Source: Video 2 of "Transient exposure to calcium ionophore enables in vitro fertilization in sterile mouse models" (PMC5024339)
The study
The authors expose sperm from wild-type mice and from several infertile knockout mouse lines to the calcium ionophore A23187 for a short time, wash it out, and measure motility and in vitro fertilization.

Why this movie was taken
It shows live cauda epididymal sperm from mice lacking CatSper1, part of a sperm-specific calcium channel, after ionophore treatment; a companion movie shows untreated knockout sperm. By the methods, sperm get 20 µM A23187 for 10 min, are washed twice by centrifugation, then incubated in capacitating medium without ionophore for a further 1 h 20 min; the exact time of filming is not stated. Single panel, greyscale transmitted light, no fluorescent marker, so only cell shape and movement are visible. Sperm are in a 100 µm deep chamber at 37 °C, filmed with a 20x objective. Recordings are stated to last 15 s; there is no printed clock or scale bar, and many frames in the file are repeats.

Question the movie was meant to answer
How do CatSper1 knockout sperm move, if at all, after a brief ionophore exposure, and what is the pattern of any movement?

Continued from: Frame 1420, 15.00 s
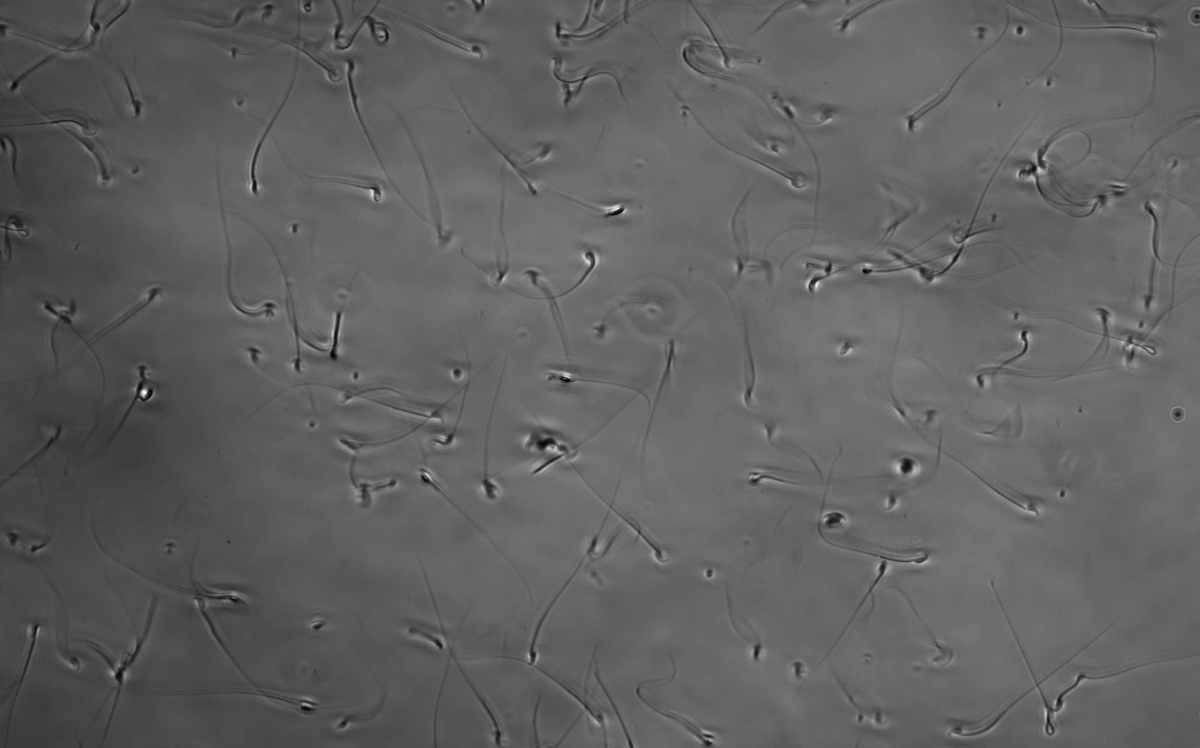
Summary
Sperm swim when ATP-powered dyneins slide flagellar microtubules. Calcium entering through CatSper normally makes that beat deep and asymmetric. These cells lack the channel, and A23187 gave them a brief calcium load before washout.

A large subset beat vigorously from the earliest intervals to 14.94 s, with no fall in overall movement across the recording. By 1.68 s cells were hooking, straightening and hooking again. One held cell curled its tail nearly into a loop at 12.94 s and had opened it by 13.07 s. One tethered cell turned about a full circle between about 7.0 and 8.7 s, while free swimmers advanced through 13.99 and 14.94 s. Other cells stayed quiescent, and some were moved passively.

The L-shaped cell hardly moves within most intervals but drifts about two-thirds of a tail length over the movie with its bend preserved, so it is quiescent but not firmly anchored. The motionless last 0.06 s is a repeated moment. Calcium and ATP were not measured.

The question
Yes, they move. Many CatSper1-null sperm swim or pivot vigorously, with large bends, frequent changes of heading and modest progress, among quiescent cells. The pattern resembles hyperactivation, best seen at 1.68–2.60, 10.05–10.21, 12.94–13.07 and 14.46–14.90 s.

The companion movie of untreated knockout sperm looks clearly different: most cells drift passively in parallel, and only a minority swim or beat in place. Relative to the area of cells and debris in view, about twice as much changes from one moment to the next after ionophore. This supports the pulse as the cause, but there is one field per condition, with different cell density and debris.

The file holds only about 12 distinct moments per second. One head-held cell alternates between arch and J about three times a second from 1.5 to 5 s, close to the 3.7 Hz reported for hyperactivated mouse sperm [PMC4354980], but a faster beat could look the same at this sampling, so frequency and asymmetry are not measured. Spinning is weaker evidence, since tethered sperm that do not roll also spin in calcium-poor medium [PMC4354980]. Fertilizing ability cannot be judged here.

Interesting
1. The L-shaped sperm keeps its bend from 0 to 15 s while drifting. Its flagellum may be locked by calcium or dynein arrest, or angulated by swelling or damage. I am confident of the persistent shape, not the cause. Calcium imaging, viability dye, osmolarity changes and demembranation with ATP could separate these.

2. Active and quiescent cells coexist after the same treatment. They may differ in calcium clearance, mitochondrial or ATP state, or survival of centrifugation. The mixture is clear, the cause unknown. Single-cell calcium and viability imaging alongside tracking, with mock-treated, washed controls, would test this.

3. Several sperm right of centre radiate from a shared hub, clearest at 10.24 s, and its cells keep beating. They may agglutinate through sticky head surfaces or be caught on debris. Clustering is fairly certain, head-to-head adhesion only probable. Higher magnification, acrosome staining and cluster counts with and without ionophore would help.

4. One straight-tailed sperm travels tail-first by more than three tail lengths between about 7 and 15 s. The direction is clear. A partner caught on its tail may tow it, or its faint distal tail may beat unseen; faster, higher-magnification imaging through focus would decide.

